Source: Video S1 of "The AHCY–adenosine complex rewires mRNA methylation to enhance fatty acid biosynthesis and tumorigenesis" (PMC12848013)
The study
The authors ask how AHCY, an enzyme of the methionine cycle, and its metabolite adenosine (ADO) relate to methylation of messenger RNA and to tumour growth, using human cell lines, purified proteins and mice.

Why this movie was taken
It is a test of a fluorescent sensor built to follow the AHCY-adenosine complex in living cells. Live HEK293T cells (human embryonic kidney line) express the sensor, AHCY with a conformation-sensitive, circularly permuted EGFP inserted in a loop (green). Cells sit in Tyrode's solution with glucose and are imaged by spinning disk confocal microscopy before and after 100 µM adenosine is added. Single panel; the label "ADO" is absent in the first frame and present in the last. The construct is not named in the frames; it is probably the working sensor, Sensor C1, rather than the non-binding control mutant (E156A). Scale bar 10 µm. No clock is printed and the frame interval is not given.

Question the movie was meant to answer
Does the green fluorescence of the sensor-expressing cells change when adenosine is added, and if so how, in which cells and how quickly?

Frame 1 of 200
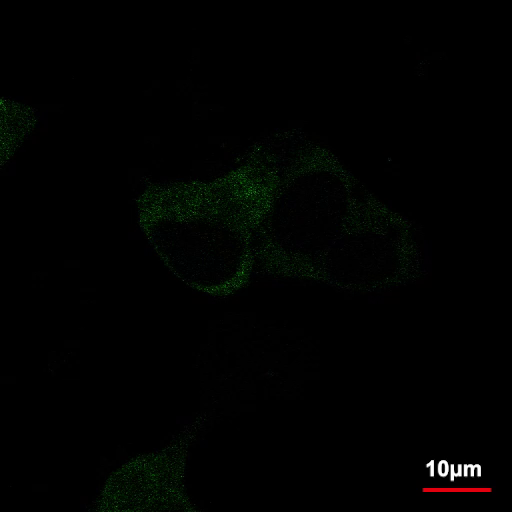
These HEK293T cells carry a sensor made from AHCY, the methionine-cycle enzyme that reversibly splits S-adenosylhomocysteine, the by-product of methylation reactions, into adenosine and homocysteine. From other work, AHCY is a tetramer whose subunits close when substrate binds [PMC8044520]. The cpEGFP inserted in a loop should feel that movement as a change around its chromophore, so its brightness can report binding without new protein being made. The experiment will add 100 µM adenosine outside the cells. To reach a cytosolic sensor it must cross the membrane, probably through the equilibrative nucleoside transporters ENT1 and ENT2, and compete with adenosine kinase and deaminase, which clear it.

The cells are now at rest, before adenosine, and the sensor glows only dimly, which fits mostly unliganded AHCY with perhaps some occupied by endogenous adenosine. The sensor fills the cytoplasm of a central cluster and of two cells cut off by the field edge, while the nuclei stay mostly dark; a fusion tetramer is probably too large to diffuse through nuclear pores. The cluster holds a bright cell, a very dim upper neighbour and a right-hand neighbour with two dark ovals inside one outline. The smaller oval is about 10 µm long and ringed by cytoplasm, so the right-hand neighbour is probably binucleate or two cells in close contact. One clustered cell is brighter than its neighbours, most likely because it expresses more sensor, so each cell must be compared with its own baseline.

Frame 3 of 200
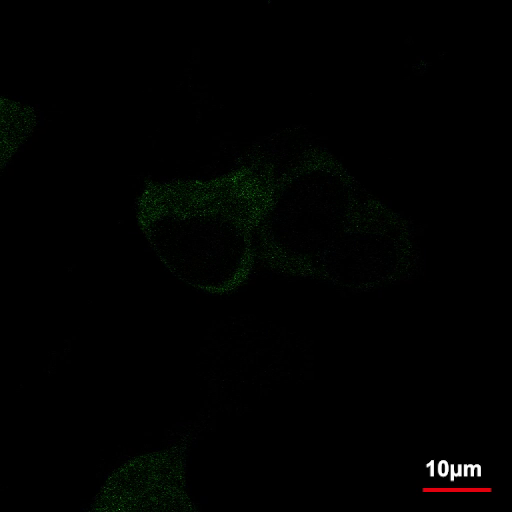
The cells are still at rest with no adenosine label, and the sensor already loses signal: the bright clustered cell, its right-hand neighbour and both edge cells all dim, by roughly 5 to 20 percent. The loss is small, but it is larger than pixel noise averaged over a cell can explain, and all cells share it. A shared fall this early, with nothing added, fits photobleaching or a small focus shift better than ligand leaving the enzyme. A drop in endogenous adenosine cannot be excluded from one channel.

The sensor remains cytoplasmic, the nuclei stay mostly dark, and the brighter clustered cell keeps its lead over its neighbours, as expected if that difference reflects expression level. Any later rise will have to be judged against a resting signal that is not yet steady.

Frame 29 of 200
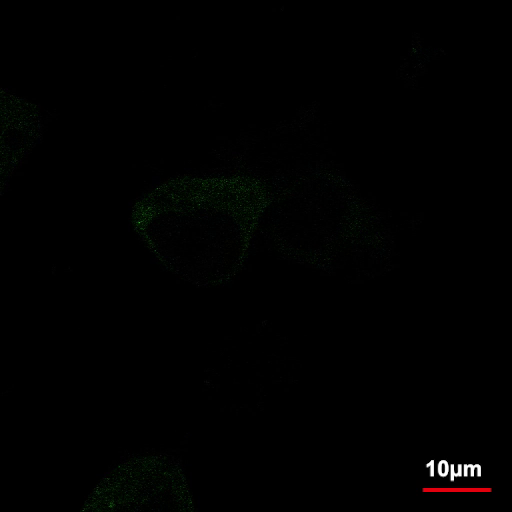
The sensor cells are still without added adenosine, and their fluorescence has sunk smoothly, fastest at first and nearly level by this frame. The bright clustered cell and both edge cells have lost about half of their displayed signal, and the right-hand neighbour about two thirds. There is no sudden step.

The cell outlines change as well, so dimming is not the whole story. The right-hand neighbour's outer end draws in by several micrometres and its smaller nucleus loses most of its bright cytoplasmic surround. The bright cell's rim below its nucleus falls from brighter than the rest of its cytoplasm to well below it, and the lower cell loses its fine upper tip. A round dark gap about 3 µm wide appears in the cell at the left edge, much smaller than the neighbouring nuclei, so it is probably a large vacuole or the tip of a nucleus. These changes suggest that the optical section has moved through the cells, or that the cells have shifted, probably with photobleaching on top. Falling endogenous adenosine could also dim the sensor, but would not redraw nuclei and edges.

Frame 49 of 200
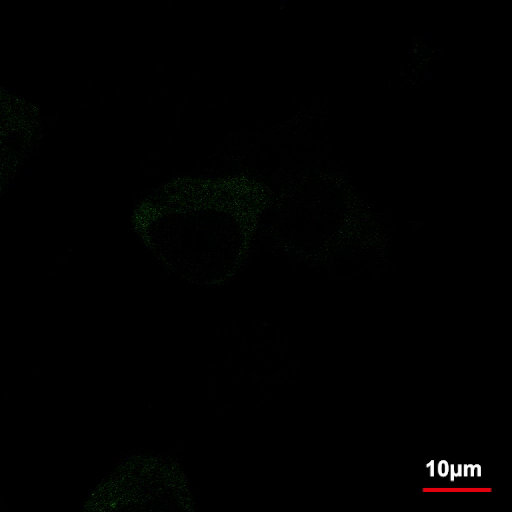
The cells are still without added adenosine, and the sensor gives no sign of new ligand binding. The early fading has almost stopped: both edge cells stay level within their flicker, and the bright clustered cell and its right-hand neighbour lose only about a tenth. The resting signal is therefore close to a steady baseline, which fits roughly constant ligand occupancy with slight photobleaching. The dim right-hand neighbour is now little more than a faint ring around its larger nucleus.

Cell borders and the main nuclear outlines stay almost fixed, so the optical section has largely settled too. A slight drift or cell movement may persist, since the nucleus of the lower cell, cut by the field edge, shows as a somewhat clearer dark area.

The bright cell's cytoplasm is patchy, with rounded gaps where organelles probably exclude the sensor. Its steady outline argues against gross swelling or rounding in Tyrode's solution.

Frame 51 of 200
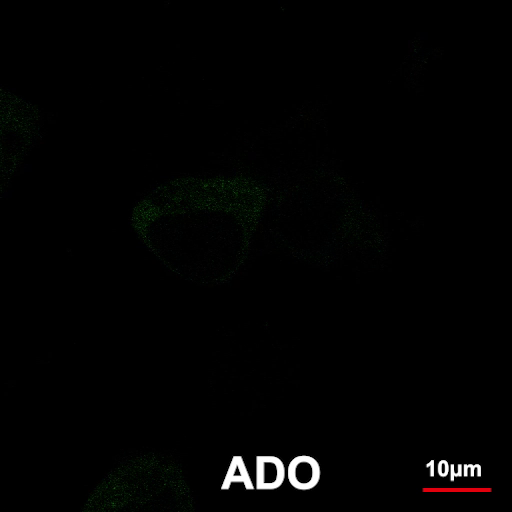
Adenosine is now marked as added, but the AHCY sensor has not yet responded: the bright clustered cell, its dim neighbours and the two edge cells all stay at their previous level, within the flicker of so weak a signal. This is the first image to carry the label, so the lack of response covers a single image and says little about whether the sensor works.

Some delay is expected. Adenosine must mix through the bath, enter through transporters and outlast adenosine kinase, which from other work has a Km near 1 µM [PMC8946555], before free adenosine in the cytosol can rise and AHCY can close around it. The label may also not mark exactly when ligand reaches the cells.

Cell outlines and dark nuclei hold their positions, so the addition has caused no obvious focus jump or swelling. This makes the present level a usable starting point for each cell.

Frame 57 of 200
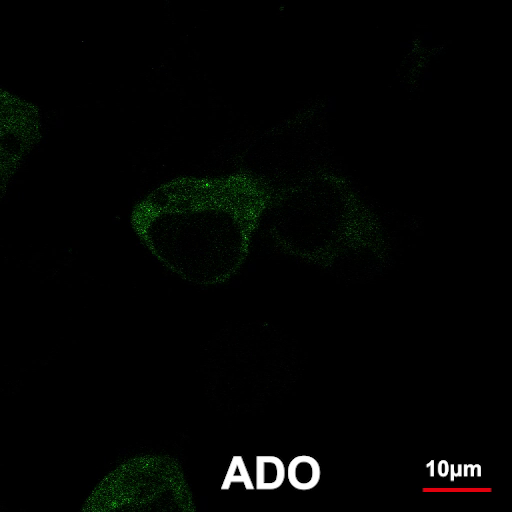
The AHCY sensor is now responding: adenosine is probably entering the cytosol faster than adenosine kinase and deaminase can clear it, and more AHCY is closing around ligand. The rise is barely visible at frame 53, one image after the label appeared, then clear and still steep. By now the bright clustered cell, its right-hand neighbour and both edge cells have each reached about three times their resting displayed signal. The dim upper neighbour and a thin sliver of cell at the upper right brighten as well, and even the very faint round cell below the cluster begins to.

Each cell brightens throughout its cytoplasm while nuclei stay mostly dark and borders stay put, which argues against refocusing or sensor relocation. A rise spread over so few frames in every cell also fits a change in existing sensor better than new synthesis, and favours the binding-competent sensor over E156A. A pH effect on cpEGFP remains possible without that control.

The bright cell's rim below its nucleus brightens in step with the rest of its cytoplasm but remains much thinner in signal than at the start. Its early thinning was therefore mainly a change in the cell or in the plane sampled, and the adenosine response has not undone it.

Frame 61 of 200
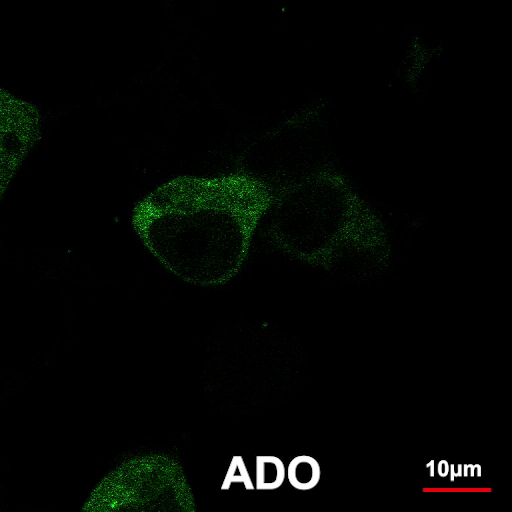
The AHCY sensor is still filling with ligand: adenosine entry probably still outpaces clearance, so more of the enzyme moves into its closed form and no plateau has been reached. Sensor signal rises again at frame 59 and further by now, to four to six times the resting displayed level. Each image is shown twice in this movie, so the flat step at frame 58 is a repeat and not a pause in binding.

The bright clustered cell, its right-hand neighbour and both edge cells rise together, each about nine tenths of the way or more to its later level, and each keeps its rank. This fits a shared rise in occupancy scaled by how much sensor each cell made. The right-hand neighbour's perinuclear cytoplasm, almost lost before adenosine, is now clearly outlined. The very faint round cell below the cluster rises by a similar factor from a far lower level, so it probably carries a little sensor or lies out of focus.

The weak haze inside the bright cell's nucleus grows in proportion to its cytoplasm, staying near a tenth of it as at the start. It could be out-of-focus cytoplasm or a small nuclear sensor pool, so "dark" nuclei should be read as "mostly dark".

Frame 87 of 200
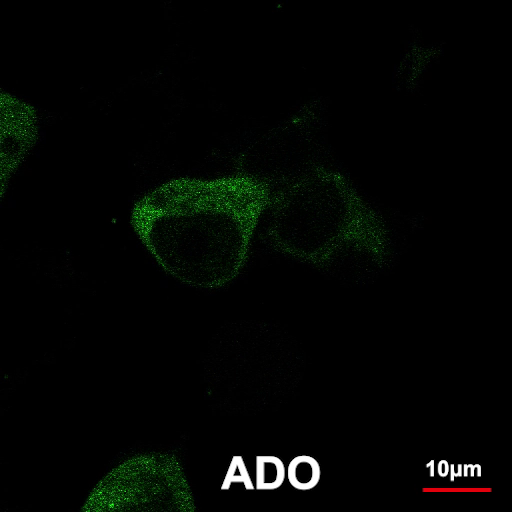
The AHCY sensor has stopped filling and now holds a plateau, so adenosine entry and clearance have probably come into balance, or most sensor able to respond is already in the closed form. The rise ends at about frame 63, some six images after the label. The signal then sags by roughly a tenth in the bright clustered cell and both edge cells by about frame 71, with the right-hand neighbour falling less, before levelling off. This small shared overshoot could mean that clearance enzymes or bath mixing briefly lower cytosolic adenosine, but bleaching or a slight focus change is not excluded. The plateau in the bright cell and edge cells is two to three times even their first-frame signal, so it is not simply recovery of what was lost before adenosine. Brightness cannot tell bound adenosine from S-adenosylhomocysteine, whose synthesis from adenosine and homocysteine AHCY's equilibrium favours in vitro [PMC8044520].

The persistent haze in the bright cell's nucleus surrounds a much darker round area, probably a nucleolus. That pattern favours a small nuclear sensor pool over blur alone, and in other work AHCY also occurs in nuclei and on chromatin [PMC8044520]. The cells neither round up nor detach, so the sustained signal is not accompanied by obvious damage.

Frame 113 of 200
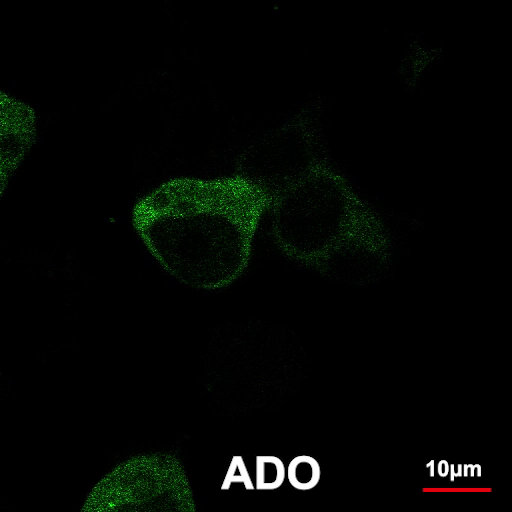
The AHCY sensor keeps its ligand-bound plateau, and no cell returns toward its pre-adenosine level. The left edge cell and the right-hand neighbour stay level, while the bright clustered cell and the lower edge cell creep up by several percent, about what the earlier sag had cost them. Adenosine kinase and deaminase have therefore not visibly cleared the cytosolic supply, probably because the bath still provides adenosine; the bath dose is far above the kinase's Km of about 1 µM [PMC8946555]. Sustained occupancy by S-adenosylhomocysteine remains possible, and a nearly flat signal cannot separate saturation from steady exchange.

The cells do change subtly. The bright cell's rim below its nucleus becomes slightly brighter, while the round gaps in its cytoplasm, probably vesicles or other organelles that exclude the sensor, persist much as before. The upper neighbour loses a small bright spot by about frame 100, while its dark nucleus becomes better outlined. These local changes fit slow cell movement or a small focus shift better than altered binding. The nuclear haze persists, and no cell rounds up or detaches.

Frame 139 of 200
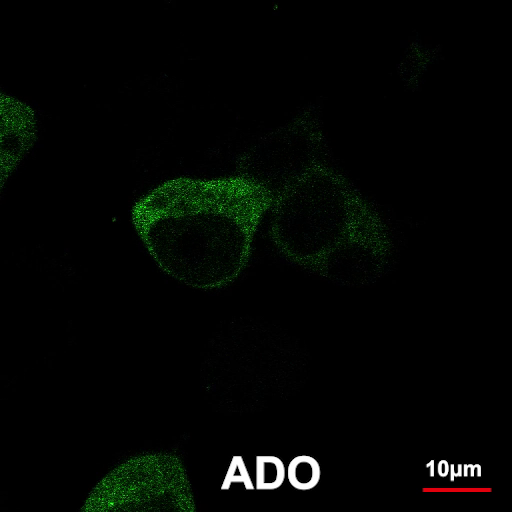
The AHCY sensor still holds its adenosine-induced signal, so ligand occupancy has probably changed little and the cells have not cleared their supply. The bright clustered cell, its right-hand neighbour and the left edge cell stay level within their flicker, with no sign of dimming. Only the lower edge cell keeps brightening, by several percent. A rise confined to one cell cut by the field edge fits a change in its thickness or position in the optical section better than a new, shared increase in binding.

The other changes are mainly in cell shape or the plane sampled. The upper neighbour's cytoplasm becomes better outlined around its dark nucleus, and one round organelle gap at the left of the bright cell becomes less distinct. These gradual, mixed changes fit organelle and cell movement or slight focus drift.

The rounded dark area at the lower end of the right-hand neighbour shows a darker spot inside it, as the bright cell's nucleus does. It is the smaller oval present from the start, so it is probably a second nucleus and not a vacuole; the cell is binucleate or is two cells pressed together.

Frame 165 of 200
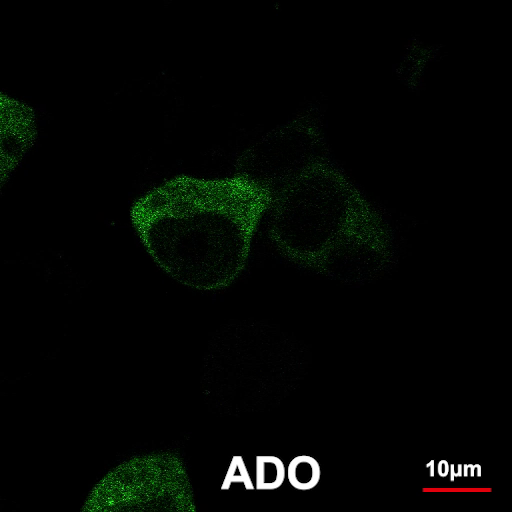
The AHCY sensor is still largely ligand-bound: no cell returns toward its pre-adenosine level, so the cytosolic ligand pool has probably been sustained through this interval too. The bright clustered cell, its right-hand neighbour and both edge cells show no significant loss and no step. Because photobleaching should still remove some signal, an even plateau could hide a slight further rise in occupancy, or bleaching may now be slow.

Organelles keep shifting within the optical section. The round gap that excludes sensor in the left corner of the bright cell persists, and a small bright spot appears near the tip of the upper neighbour, about 2 µm from where the earlier one faded. It could be the same structure, moved and back in focus, or a different one. The right-hand neighbour's smaller nucleus remains visible but is less sharply bounded, as if it lies near the edge of the optical section.

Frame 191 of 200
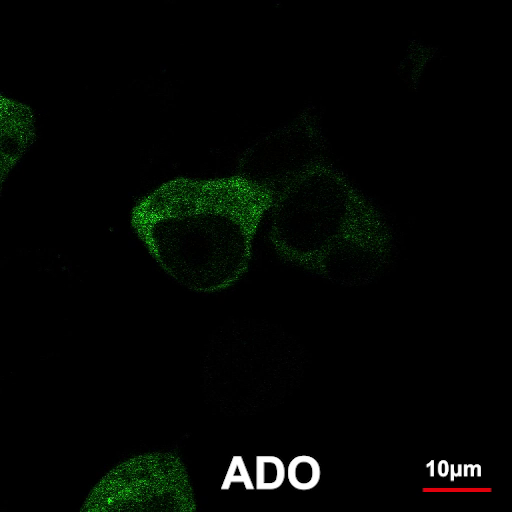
The AHCY sensor stays largely ligand-bound almost to the end of the movie: both edge cells, the bright clustered cell and its dim neighbours remain near their frame 165 levels, with no return toward the pre-adenosine state. A signal this flat speaks against ligand steadily leaving the enzyme. Adenosine supply probably still offsets clearance, although S-adenosylhomocysteine could hold part of the sensor closed.

The bright cell slowly changes around its nucleus. The round gap in its left corner largely fills in, and the cytoplasm left of the nucleus widens from about 2.2 to 2.7 µm as the nuclear outline draws inward. The rim below the nucleus keeps its width, with only flickering bright patches along it. The upper neighbour's small bright spot fades somewhat. These local changes fit organelle and nuclear movement or slight focus drift. The cell stays spread and its nucleus keeps most of the sensor out, so its nuclear barrier and plasma membrane are probably intact.

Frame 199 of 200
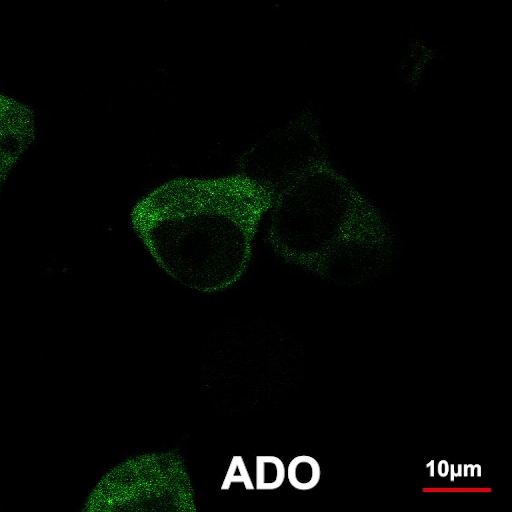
The AHCY sensor ends the movie still in its adenosine-induced state: the bright clustered cell, its dim neighbours and both edge cells keep their signal, with no change beyond flicker. Cytosolic ligand supply has therefore probably kept pace with clearance to the end.

The bright cell's layout is also unchanged since frame 191: the cytoplasm left of the nucleus stays widened and the rim below it is continuous. Its nucleus still holds only the weak haze around a darker, probably nucleolar, area.

Overall, every cell that carries detectable sensor brightened within several frames of the label and levelled off soon after frame 61, as expected if adenosine enters and closes existing AHCY sensor. Only the lower edge cell went on brightening slowly, probably because its position in the section changed. Without a washout, the movie cannot show whether binding reverses. Without E156A or a pH control, it cannot prove that binding causes the rise, and with no frame interval the rate in seconds stays unknown.

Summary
AHCY reversibly splits S-adenosylhomocysteine into adenosine and homocysteine, and from other work its subunits close when substrate binds [PMC8044520]. The inserted cpEGFP should turn that closure into brightness, so existing sensor can report binding without new synthesis.

Without added adenosine, the HEK293T cells held dim, mainly cytoplasmic sensor. It lost half or more of its displayed signal by about frame 25, while cell outlines shifted, then stayed nearly level to frame 49. Focus or cell shifts and bleaching probably explain most of that loss; falling endogenous ligand is possible. The ADO label first appears at frame 51, with no response in that image. The sensor began to rise at frame 53, was near half its full rise at frame 57 and peaked at about frame 63. This probably reflects adenosine entering faster than adenosine kinase and deaminase cleared it. After a small sag of about a tenth, the signal stayed high through frame 199, so supply and clearance probably balanced, or responsive sensor was saturated. Cells stayed spread, with nuclei mostly dark. Frame intervals are unknown, so times in seconds cannot be given.

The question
Yes: sensor fluorescence rises about five- to sixfold in displayed intensity after adenosine addition in the bright clustered cell, its right-hand neighbour and both edge cells. The dim upper neighbour, the sliver of cell and even the very faint round cell below the cluster also rise. Fold values are approximate because the display cuts off weak signal. Frames 29–51 show the pre-response level, 53–61 the rise, and 63–199 the sustained plateau. The rise starts from a nearly level baseline, borders stay put, and the plateau exceeds even the first frame by about two- to threefold, so refocusing is an unlikely cause.

The movie answers direction and cells clearly, but speed only in images. Each image is shown twice, so 200 frames hold 100 images: the response starts one image after the label and is complete about six images after it. It does not prove that AHCY–adenosine binding causes the rise, because it includes no E156A, vehicle or pH control, and no washout. The paper's two companion movies also brighten after ADO and dim after a later addition labelled ABA, but they end below their starting level, so they do not cleanly separate loss of ligand from fading.

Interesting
First, the bright cell's nucleus holds a weak haze around a much darker, probably nucleolar, area. The haze is near a tenth of the cytoplasmic signal before and after adenosine, so it brightens in proportion. A small nuclear AHCY pool may also bind ligand. Confidence is low to moderate: blur from the cytoplasm would also scale in proportion, but should not spare the nucleolus. Z-stacks with a nuclear marker and a nuclear-targeted sensor would test it.

Second, bright and dim cells rose on nearly the same time course, each close to half-way at frame 57 and about seven tenths at frame 59. Adenosine arrival or entry may set the pace, with little ligand buffering by the sensor. Confidence is moderate in the shared timing and low in its cause; per-cell ΔF/F₀ against an expression tag, with and without the nucleoside transport inhibitor NBMPR, would test it.

Third, the plateau persisted without returning toward baseline. Bath adenosine, far above adenosine kinase's Km of about 1 µM [PMC8946555], may outpace clearance, or S-adenosylhomocysteine made by AHCY may hold the sensor closed. Confidence is high in the persistence and low in its cause. Washout, inhibition of adenosine kinase or deaminase, and metabolite measurement with homocysteine varied could separate these explanations.

